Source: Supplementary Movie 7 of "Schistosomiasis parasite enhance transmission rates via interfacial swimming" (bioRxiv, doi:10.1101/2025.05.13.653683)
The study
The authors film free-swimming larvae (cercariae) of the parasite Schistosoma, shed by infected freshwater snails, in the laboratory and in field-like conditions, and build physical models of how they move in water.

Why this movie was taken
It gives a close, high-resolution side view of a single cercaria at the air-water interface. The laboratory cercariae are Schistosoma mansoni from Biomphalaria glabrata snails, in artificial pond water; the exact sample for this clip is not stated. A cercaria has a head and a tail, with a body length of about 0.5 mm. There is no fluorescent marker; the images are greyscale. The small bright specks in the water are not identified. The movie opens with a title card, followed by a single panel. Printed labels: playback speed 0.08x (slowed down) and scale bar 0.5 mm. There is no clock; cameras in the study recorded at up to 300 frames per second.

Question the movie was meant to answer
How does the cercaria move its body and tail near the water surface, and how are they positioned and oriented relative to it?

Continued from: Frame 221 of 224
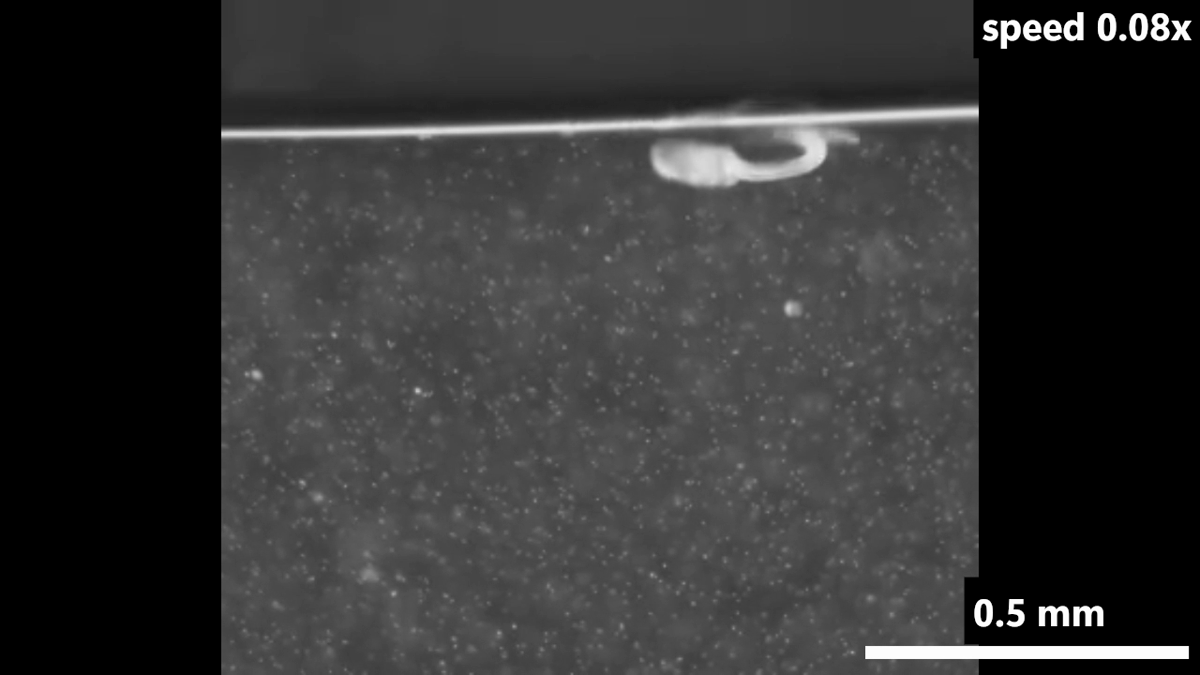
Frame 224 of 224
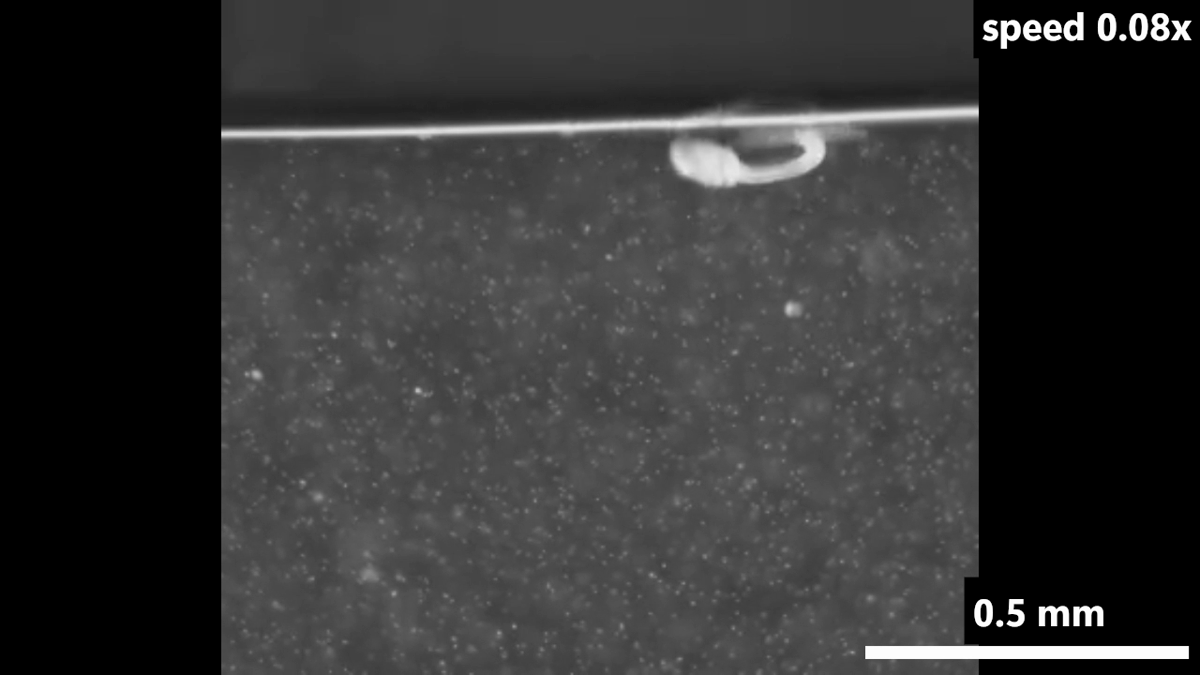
The cercaria reaches the end of its bend toward the surface, and the stroke now folds the head more than it hauls the body. Over about 7 ms (assuming 300 images per second), the head's front advances roughly 0.03 mm tailward and tips up, still just submerged, while the head-tail junction and the hook's outer edge barely move. The head's visible length falls about 20%. Tilt explains part of this; turning or body-wall contraction probably accounts for the rest.

The headward furca, probably the blurred streak beneath the interface, now extends further toward the head, while its partner still points away. Both are thus spread when the tail's pull is nearly spent, as the drag-anchor idea expects.

The movie ends before the tail reopens. Since the larva beats throughout the followed sequence, this clip gives no support to my opening idea that it rests at the surface to save fuel; it shows tail-first swimming beneath the interface, with the head behind.

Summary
The cercaria swims tail-first just beneath the air-water interface, with its head trailing. Its tail bends into a hook toward the surface, opens, swings through the opposite half-stroke, and reaches forward again. Opposing longitudinal muscles probably drive this. In each half-stroke the tail draws the head forward while the furcae are spread or crosswise and the tail end slips little. The tail end then slides ahead as the stem straightens, with the furcae probably folded. The head's front gives back about 0.055 mm, more than half of its gain, but much of that is the head lengthening in view; the head-tail junction loses only about 0.035 mm.

The whole posture repeats about every 29 frames. Every sixth frame is a repeat, so a beat is 24 distinct images, or about 12.5 beats per second if the camera took 300 images per second. The larva advances nearly 0.1 mm per beat, about 1.2 mm per second on the same assumption. The beat is probably partly out of plane, and I saw no rest.

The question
The movie answers this partly: clearly for posture and direction, less so for mechanism. The larva lies roughly along the interface, tail leading and head within about 0.12 mm of the surface. The far tail curves up to or near the interface and slides along it. The head is usually submerged, nearly level when the tail is extended (frame 159), and tips up, sometimes touching or almost touching, late in hooks and early in recoil (frames 112, 168). Frames 102-116 and 131-144 show hauling then reaching; frames 173-186 and 201-214 show the opposite half-stroke. One side view cannot resolve out-of-plane bending, establish true attachment, or show how the surface affects speed.

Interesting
First, the furcae spread, or cross the stem as a clear T (frames 89, 118, 147, 176), during hauling, and narrow to one leading taper during reaching. This could be a drag ratchet, although folding starts after the slide begins. I am fairly confident of the pattern, less of its cause. Trimming furcae, or tracking flow around them, would test it.

Second, each beat hauls the head twice: once with the surface-facing hook and once with a foreshortened, probably out-of-plane bend. The two look different, yet each carries the head-tail junction a similar net distance, about 0.05 mm, so the nearby surface does not visibly make one half-stroke useless. Synchronized side and top views, near and far from the surface, would show whether the strokes truly differ.

Third, the head's visible length falls from nearly 0.18 to about 0.1 mm and recovers twice per beat. It may be turning, or its body wall may contract with the tail, suggesting shared neural timing. Turning seems likelier, since its ridges appear before it shortens and it re-lengthens without thinning (frame 216). Two-view imaging would measure true length; muscle calcium imaging, if feasible, could reveal coordination.

